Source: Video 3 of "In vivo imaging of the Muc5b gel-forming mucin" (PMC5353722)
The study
The authors use a knock-in reporter mouse in which the gel-forming mucin Muc5b is tagged at its end with enhanced GFP, and test whether the mucin can be followed in tissues, in explants and in living mice.

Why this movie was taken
It is part of the basic test of live imaging in anaesthetised adult mice by probe-based confocal laser endomicroscopy (488 nm laser), with a thin fibre probe moved by hand through a body cavity. The supplement legend gives the site as the vagina and cervical region; the main text numbers the movies differently and calls Movie 3 the nasal cavity, so the site is not fully certain. Two panels: left, wild-type (+/+), the control without GFP; right, heterozygous Muc5b-GFP (ki/+). Green is fluorescence in the GFP channel; tissue, hairs or debris can also autofluoresce in it. The white outline is the edge of the probe's field. Scale bar 100 µm. No clock is printed; the cervix recordings in the study lasted 10–30 s.

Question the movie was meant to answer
Can Muc5b-GFP be told apart from background in a living mouse, and if so, where and in what form does the signal appear?

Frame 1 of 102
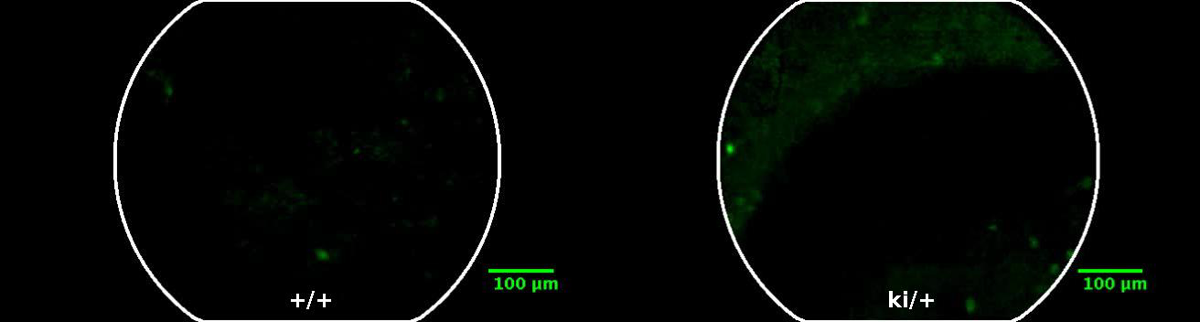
A mucosal surface in a living mouse is being sampled here, on the way to secretory cells that make Muc5b, a gel-forming mucin. From other work, such cells link Muc5b into long disulfide-bonded polymers (PMC4047408), store it dehydrated in granules and release it by exocytosis; the polymers then take up water and swell into mucus (PMC3776272, airway cells). Because GFP is fused to Muc5b itself, the signal should report the mucin both stored in cells and secreted as gel. The site is most likely the vaginal entrance leading to the cervix: the supplement legend says so, and the study's nasal film is a separate recording. The wild-type mouse, lacking GFP, shows how much the tissue and debris glow by themselves.

At the start, the knock-in mucosa carries a weak, continuous signal in a curved band over 100 µm wide, bordering a dark region, with a fainter patch across from it. The wild type has only scattered specks and wisps. That difference is tempting, but the legend reports weak background and autofluorescent particles at the vaginal entrance in both genotypes, so the band cannot be assigned to Muc5b and is probably autofluorescent tissue. The dark region is probably lumen or tissue out of contact with the probe. The knock-in's compact spots could be cells, mucus clumps or particles; similar spots in the wild type mean that autofluorescence is enough to explain them.

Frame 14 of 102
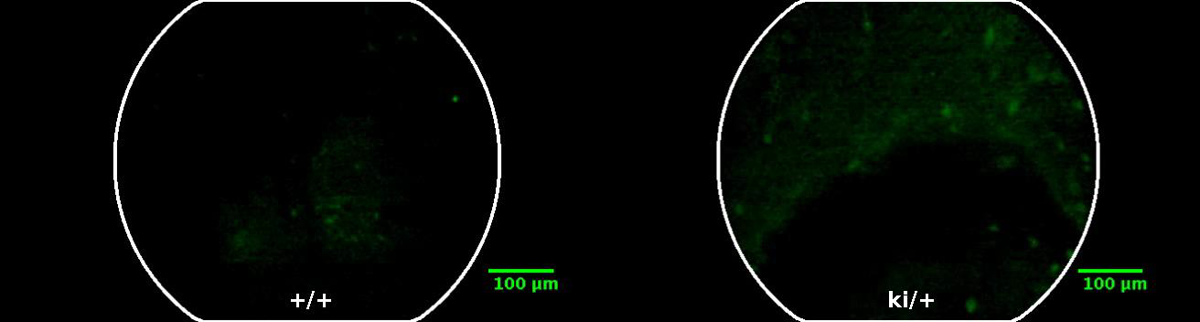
The knock-in mucosa is being shifted against the probe and pressed more fully onto it, bringing more weakly glowing surface into view. The diffuse band spreads about 100 µm into the dark area, while a spot near its edge keeps its identity and travels with it, though less far. The band therefore both slides and gains contact, which explains its growth better than new secretion and supports reading the dark area as poor contact. More compact spots appear within the band. They could be the first filled secretory cells, mucus clumps or autofluorescent particles.

The spots and faint patch across the dark area stay fixed while the mucosa moves, so they are probably material stuck to the probe or a fibre artefact, not opposing mucosa.

The wild type briefly shows long strands, perhaps hairs or stromal fibres, then a faint patch whose haze reaches about the same brightness as the knock-in band. Background can thus be fibrous, punctate or diffuse, and the knock-in's broad sheet is not by itself evidence of Muc5b; it covers more area, but that can reflect contact.

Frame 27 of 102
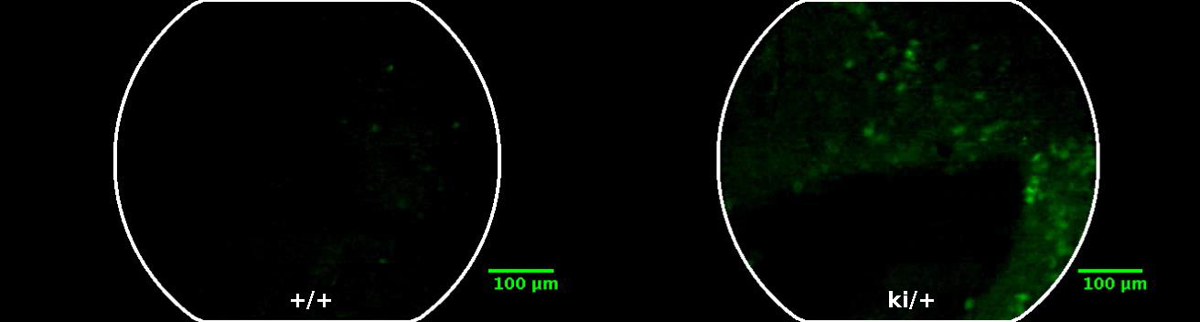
The knock-in mucosa now shows many separate bright bodies, roughly 10–20 µm across, set in a dimmer sheet; these, rather than the sheet, are the first convincing Muc5b signal. Through the middle of the interval they move together, keeping their shapes and spacing, and then almost stop. Flowing fluid would shear such a pattern, so mucin-filled secretory cells scattered among cells holding less mucin now seem likelier, although clumps in a cohesive gel could also move as a unit. The sheet between them is no brighter than the earlier band, so it is probably tissue background, though secreted mucin or out-of-focus cells could add to it.

At the end, the mucosa shifts abruptly and a second lobe appears across the dark region, brighter and more densely packed. This is probably a neighbouring fold brought into contact, richer in filled cells or better coupled to the probe; new mucin synthesis could not act so fast. A round dark hole stays fixed while tissue passes, so it is a probe defect, not a gland opening.

The wild-type mucosa shows only a faint, shifting patch and specks, so autofluorescence explains the knock-in's dense population poorly, though not necessarily every spot.

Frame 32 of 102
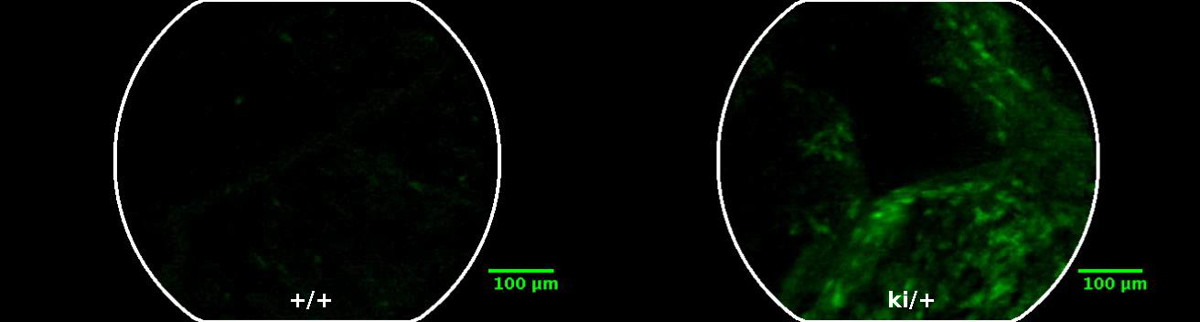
The knock-in mucosa presents a dense population of Muc5b-bearing bodies, then its signal takes a different form. As the sheet slides beneath the probe, a bright round body and a short cluster beside it keep their shapes and relative positions, and they barely move while the tissue pauses. That persistence strengthens the case for filled secretory cells, though clumps in cohesive gel remain possible. The bright lobe is continuous with the earlier band around the dark region, so it need not be a separate fold as I suggested.

In the last step the discrete bodies give way to streaked bands converging on a junction. Streaks run in different directions along different bands, so motion blur alone explains them poorly; the probe has probably reached folded epithelium seen obliquely, or secreted Muc5b drawn into strands. The change is too abrupt for secretion.

The wild-type mucosa now shows very faint crossing lines, so linear shape alone is not specific to Muc5b; the knock-in's much stronger signal is more telling.

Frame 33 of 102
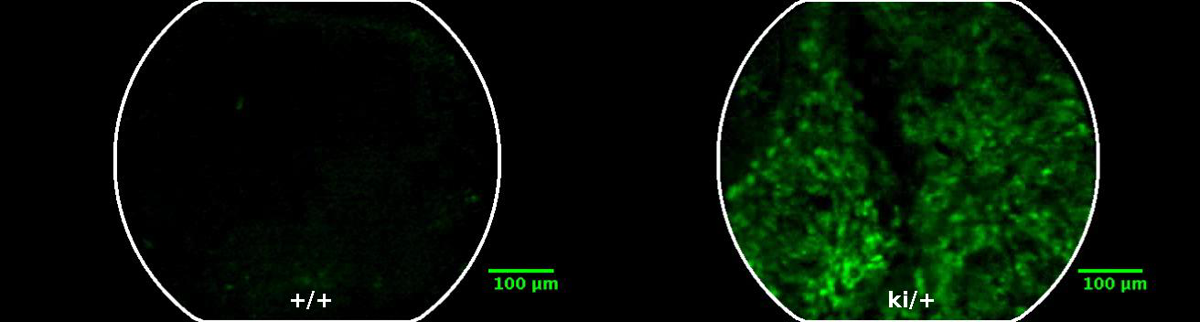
The knock-in mucosa now meets the probe almost face-on, and Muc5b appears as a near-continuous carpet of bodies mostly 10-20 µm across, with dimmer signal between them. None of the earlier streaked bands can be matched to this pattern after a single frame, so the probe has jumped to new tissue or changed its contact; secretion could not refill the field this fast. Such close packing favours an epithelium rich in mucin-filled secretory cells, although a lumpy mucus coat is not excluded.

Two stretches of this carpet flank a narrow dark cleft, probably a furrow between folds that lies out of focus or out of contact. Beside it, bright bodies surround a dark centre about 13 µm wide. This could be secretory cells around a small crypt or gland mouth, but one frame cannot rule out a chance arrangement.

The wild-type mucosa replaces its faint crossing lines with a broader dim haze and one faint curved line near the field's edge, perhaps a fold edge, hair or fibre. Even where its haze covers more tissue it stays several times dimmer than the knock-in carpet and has no dense bodies, so autofluorescence alone is a poor explanation for that pattern.

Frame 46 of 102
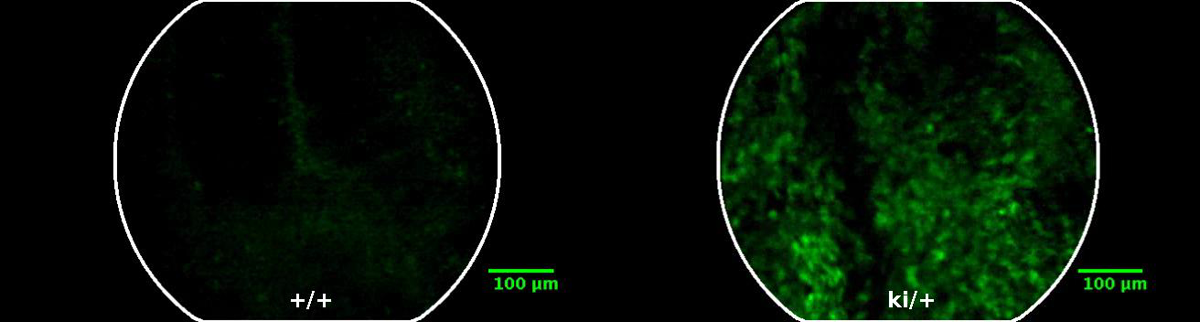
The knock-in mucosa is sliding under the probe as one coherent sheet, not refilling with mucin. Muc5b-bearing bodies on both banks of the cleft travel more than 100 µm together, mostly along its length, with a shared pause, and the cleft moves sideways with them. That supports a furrow in the tissue. Clusters of bodies largely hold their arrangement, as expected of filled secretory cells anchored in an epithelium, although a cohesive mucus coat could also ride along. A dimmer stretch of mucosa follows, with fewer filled cells or poorer contact.

A dark hole and one elongated bright body stay put while mucosa passes, so they probably belong to the probe or material stuck to it; not every bright body is a cell.

The wild-type mucosa shows a faint curved line bordering haze, perhaps a fold edge, hair or fibre. Folds or fibres thus glow weakly without GFP, but no dense population of bodies appears.

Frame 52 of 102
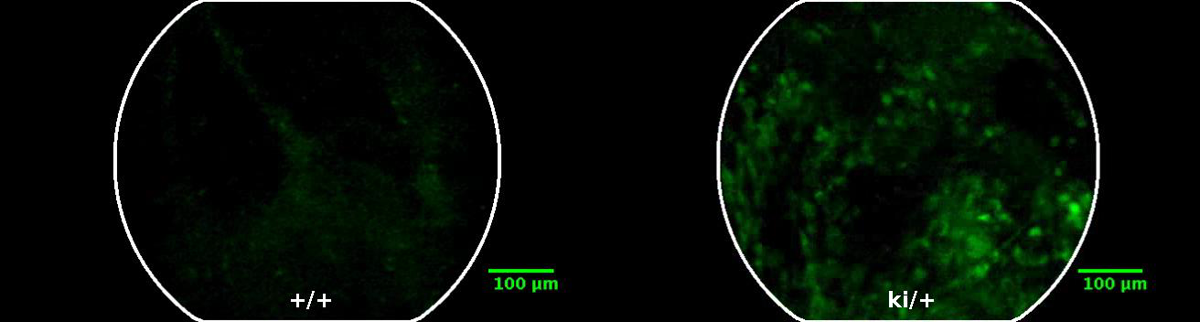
The knock-in mucosa is sliding fast and deforming under the probe, which exposes a stretch where Muc5b sits in separate bodies rather than a near-continuous carpet. Both banks of the cleft creep about 20 µm in the first step, then speed up to roughly 50–70 µm per frame, so some 300 µm of wall passes in all. The furrow narrows and breaks up meanwhile, probably as the soft wall flattens or tilts. A rounded dark area, ringed by bodies, enters and travels with the mucosa, unlike the fixed probe defect. Tissue near it lags late on, at about 15–35 µm per frame, so the sheet is not moving rigidly. The area could be a hollow out of contact or epithelium poor in filled cells; sudden mucin discharge is not needed to explain it.

A body near the field's edge stays identifiable but travels only about 120 µm, and it ends among the brightest, probably through better coupling. Such distinct, roughly cell-sized bodies favour filled secretory cells, though mucus clumps remain possible.

In the wild-type mucosa, the faint line swings while its base stays joined to haze, suggesting a flexing fold edge or fibre. No comparable population of bodies appears.

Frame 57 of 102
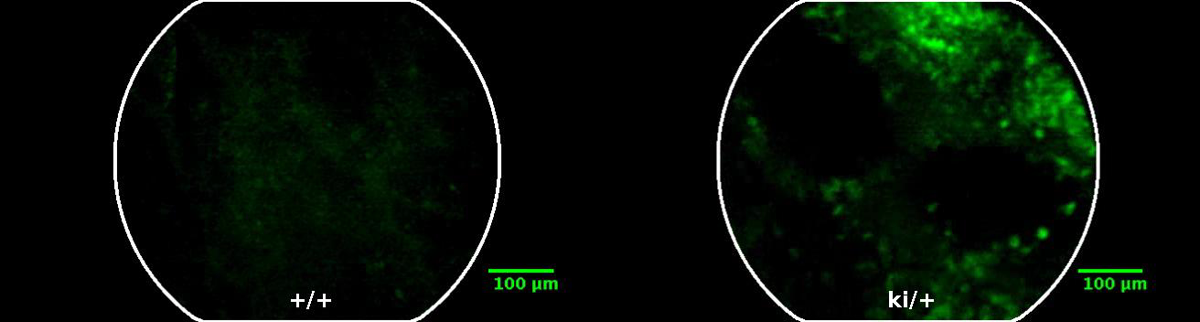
The knock-in mucosa is being dragged and stretched by the probe, and two sparsely labelled areas open up beside a dense field of Muc5b. Clusters of bodies enter at the rim and stay recognisable from frame to frame as they move inward. They therefore arrive already filled, and their dense packing again suggests secretory epithelium, or possibly a lumpy mucus coat. Their movement is fastest early and slows by the end.

The rounded dark area roughly doubles in width to about 200 µm. A lone body beside it travels well over 100 µm and ends inside it, while bodies on its far margin barely move late on. This spreading fits soft tissue deforming and partly losing contact. Yet the lone body remains visible, so some of the darkness may be epithelium poor in Muc5b rather than an empty hollow. The second dark area probably has a similar origin, with dim mucosa bridging the two.

The wild-type mucosa loses its line and keeps only diffuse haze, unlike the knock-in's bright, grainy fields.

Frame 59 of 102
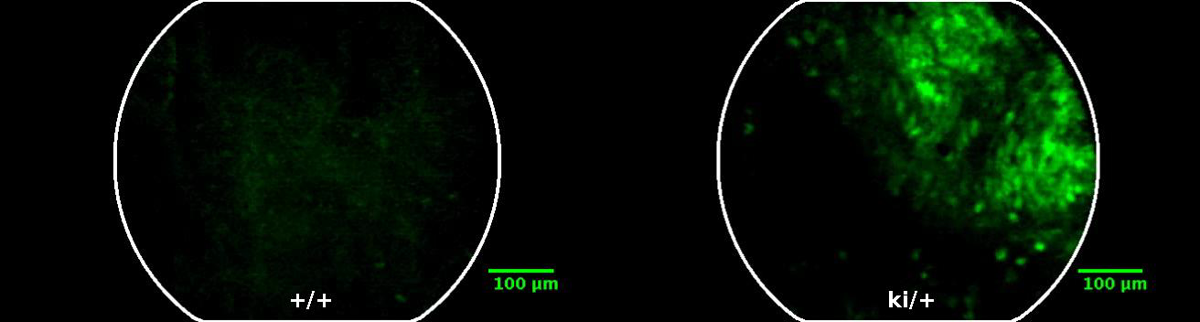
The knock-in mucosa is being pushed across the probe and pressed harder against it on one side while losing contact on the other, so Muc5b-rich epithelium appears to brighten without making new mucin. The dense field creeps about 20 µm in the first step, then lurches. A pair of bodies at its front keeps its spacing through roughly 110 µm of travel, while the brightest cluster moves only about 65 µm. That unequal motion suggests soft tissue spreading, and it fills much of the smaller dark area, as expected if that area was a hollow out of contact. Bodies are slightly drawn out along the motion, so their elongation is probably scan blur rather than mucin strands.

Bodies on the hollow's far margin shift only about 20 µm; they may belong to another fold or be stuck to the probe. The dim bridge and its cluster vanish, leaving one broad dark region, most likely through lost contact. The small hole in the advancing field matches the fixed probe defect.

The wild-type mucosa keeps only faint haze and specks.

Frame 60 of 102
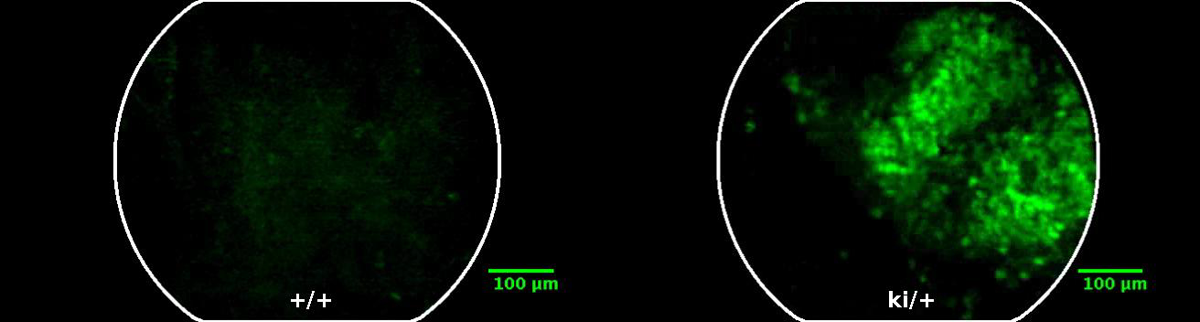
The knock-in mucosa keeps sliding and pressing onto the probe, and its Muc5b-rich surface now resolves into two dense lobes with a dim cleft between them. The two sides move unequally in this one step: the upper lobe travels about 140 µm into the neighbouring dim stretch and its far end comes into view, the other lobe shifts about 55–60 µm, and loose bodies beyond it only 20–30 µm. The soft wall is therefore shearing and bunching, not sliding as a rigid sheet. The cleft is probably a furrow between folds, held off the probe, with packed secretory epithelium on both sides; a band of epithelium poor in Muc5b would look similar. The sudden brightening fits better contact, not synthesis or secretion.

Two short bright bars appear, one in each lobe. They could be cells lined up on a fold edge, mucus strands or scan distortion. The fixed hole stays put, as does a pair of spots near the rim while nearby bodies shift, so those spots are probably stuck to the probe.

The wild-type mucosa remains faint haze.

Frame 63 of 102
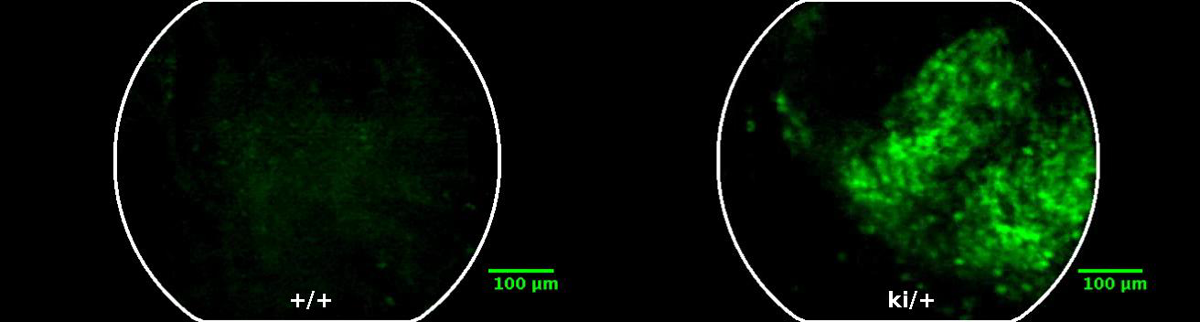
The knock-in mucosa is settling against the probe: its two Muc5b-rich lobes drift the same way, fast in the first step and nearly at rest by the end. Clusters of bodies survive the slide, and the cleft travels with the lobes, as expected of a furrow between stretches of secretory epithelium. The bright patch midway along the upper lobe moves about 75 µm, but that lobe's lower end only about 50 µm, so the soft wall is probably shortening along its length. Its upper outer part withdraws into darkness, more likely from lost contact than discharge of mucin.

The two bright bars move with their neighbours, so they belong to the tissue or its mucus; scan distortion now looks unlikely. Beside the upper lobe's bar, short parallel streaks persist as motion slows, which argues against blur. They could be rows of filled cells on small ridges, cells seen obliquely, or mucus strands.

A faint patch enters near the rim. The wild-type mucosa shows only unchanged haze.

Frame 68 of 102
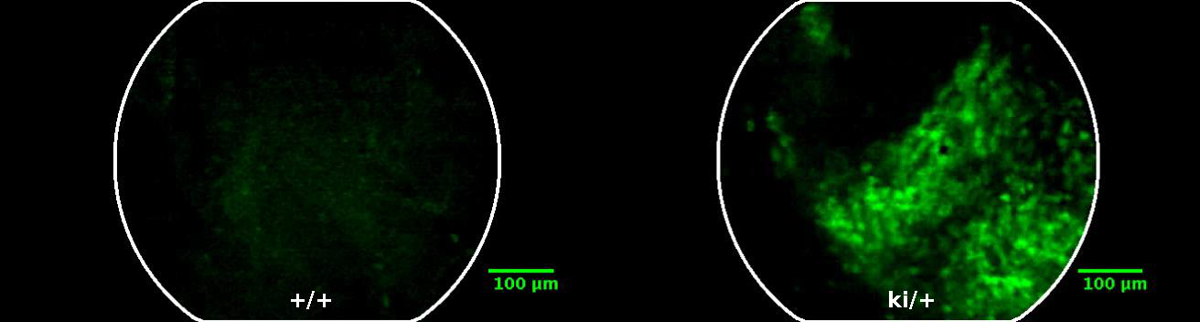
The knock-in mucosa slides again as a soft, coherent wall carrying its Muc5b with it: both lobes creep about 30 µm, then lurch some 45–50 µm in the last step. Their bright bars keep their shapes but end about 25 µm farther apart across the cleft, so the wall spreads slightly there, as a flexible furrow could.

The short parallel streaks beside the upper bar, roughly 20 µm apart, keep their number and order through the slow phase and the lurch. Such a stable pattern favours filled cells aligned on small ridges or seen obliquely; mucus strands in cohesive gel remain possible. Similar streaks, running along the lobe, now surround the fixed probe hole.

Behind the lower lobe, separate bodies enter with dark gaps, suggesting fewer filled cells or weaker contact. Across the dark region, a cluster shifts only about 30 µm, so it is probably mucosa moving unevenly, while the spot beside it stays put, presumably stuck to the probe. A patch near the rim brightens, most likely through improving contact.

The wild-type mucosa remains faint haze.

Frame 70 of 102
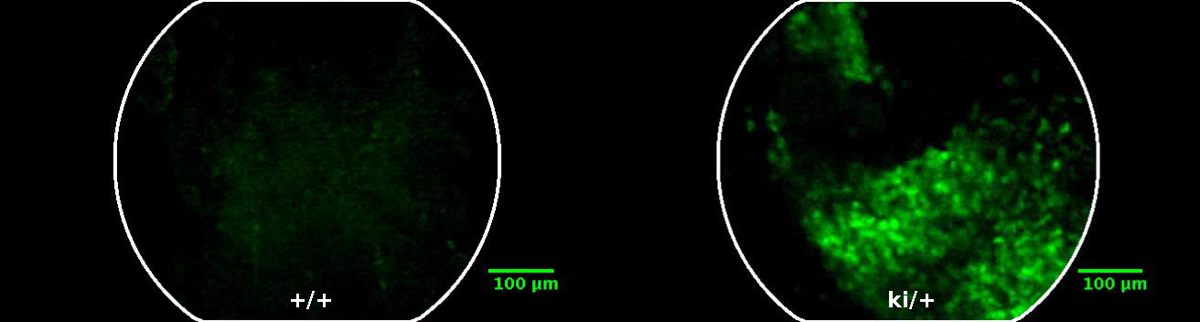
The knock-in mucosa is now buckling and shortening as it slides, which crowds its Muc5b-bearing bodies together without adding mucin. Recognisable bodies in the upper lobe's far part travel about 110 µm, fastest in the first step, while the lobe's bright bar moves only about 50 µm. The distance between them shrinks from roughly 150 to 90 µm, so the soft wall is compressed along its length or tilted, and the lobe's tip withdraws mainly by being carried along, not by discharging mucin.

As the wall shortens, many parallel streaks give way to rounder, roughly cell-sized bodies. The streaks were therefore probably filled cells stretched or seen obliquely, making my fixed-ridge idea and mucus strands less likely.

Another Muc5b-rich patch extends into view across the dark region, probably another stretch of epithelium gaining contact. The nearby cluster now stays fixed beside the stuck spot, so it too may be material on the probe.

The wild-type mucosa remains faint haze.

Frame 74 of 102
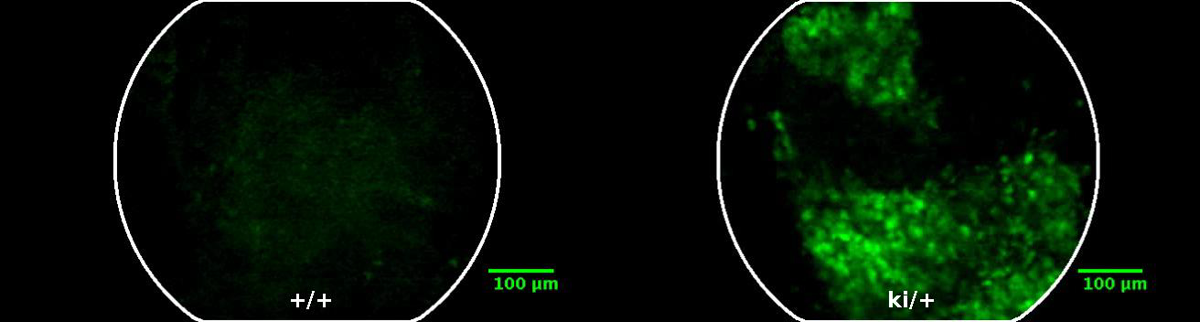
The knock-in mucosa keeps sliding and crowding together, carrying Muc5b-bearing bodies into the field rather than making new mucin. One body in the upper lobe stays recognisable through roughly 95 µm of travel, fastest in the first step and then steady. A body beyond the cleft moves only about 65 µm, so the distance between them shrinks modestly and the furrow appears less distinct, as expected of a soft wall still being compressed. A column of roughly cell-sized bodies enters the denser area with its order kept, which further favours filled cells anchored in epithelium.

Across the dark region, the other Muc5b-rich patch enlarges as its tip advances and more bodies enter behind it. Its sideways drift opposes that of the main field, so it is probably a separate fold or a differently strained part of the same wall. The nearby cluster shifts by less than 10 µm, but it moved with the mucosa a few frames ago and dim tissue still links it to the main field. A fold edge or a mucus strand held at one end therefore fits at least as well as material stuck to the probe.

The wild-type mucosa remains faint haze.

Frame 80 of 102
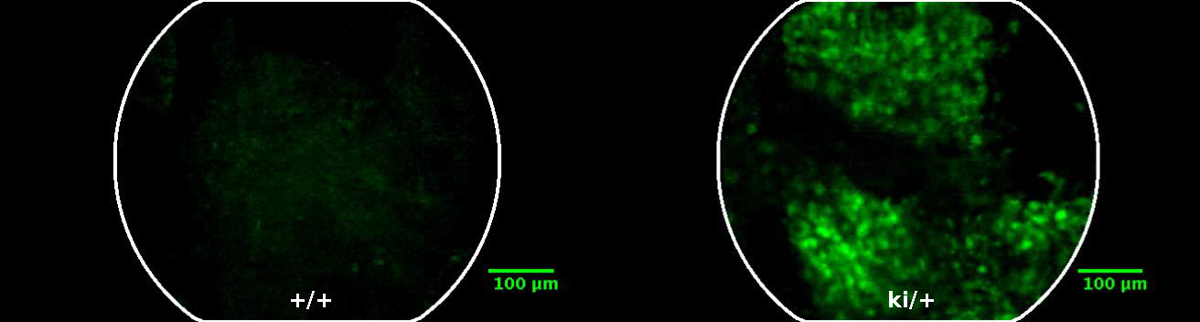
The knock-in mucosa is now shearing and stretching as it slides, so its Muc5b-rich main field splits in two. On one side a bright body travels about 90 µm in the first three steps, while the brightest packed cluster on the other side barely moves. Between them the packed bodies give way to a dim, sparse stretch, probably soft wall pulled thin or losing contact, reversing the recent crowding; its signal is displaced rather than visibly secreted.

Across the dark region, the other patch spreads unevenly: bodies inside it advance about 85 µm toward the gap, its leading side runs well over 100 µm, mostly sideways, and its trailing edge stays put. That fixed boundary is probably a limit of probe contact, not the end of Muc5b-producing epithelium. A loose faint body drifts the same general way, so dim material rides along too.

The cluster near the rim is drawn out midway into a thin arc that reaches the stuck spot, then breaks up and fades while the spot stays. This behaviour fits secreted mucus pulled into a thread better than a cell or a probe deposit, although a bending fold edge is possible. A small hook also appears on the main field's margin facing the gap.

The wild-type mucosa remains faint haze.

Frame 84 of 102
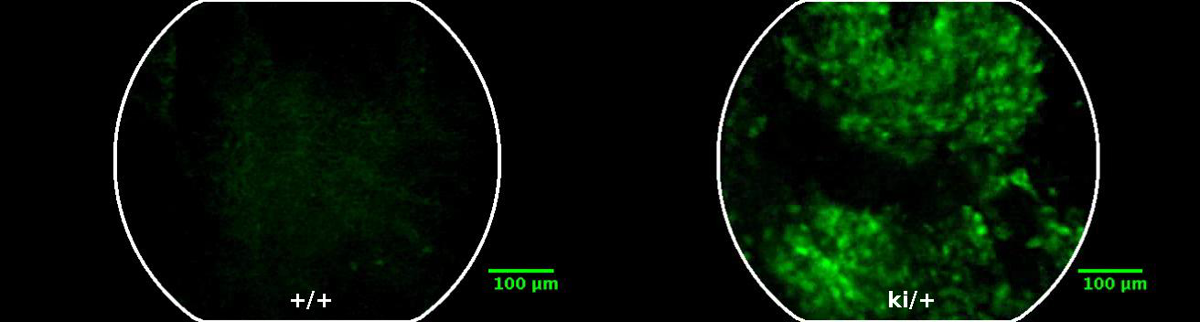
The knock-in mucosa keeps deforming against the probe, and more Muc5b-bearing surface comes into contact without any visible release. In the patch across the dark region, a pair of bodies moves about 60 µm toward the gap at a steady pace. The patch's outer edge spreads sideways by some 85 µm, with the bodies just inside it nearly still over the last two steps. A dark notch opens between these two parts, so the patch is shearing, perhaps along a crease.

In the split main field, a trio of bodies shifts about 70 µm toward the brightest cluster, fastest at first, which partly reverses the earlier stretching. A dark space opens behind it, more likely lost contact than discharge.

The small hook on the main field's margin brightens and is drawn across the gap into an angular, branched strand, moving mainly in the last two steps, with one arm still pointing back to the bodies it came from. This fits secreted mucus being pulled from the surface, although a fold edge seen on its side or an autofluorescent fibre is possible. The other cluster, near the rim, does not contribute to it. The wild-type mucosa remains faint haze.

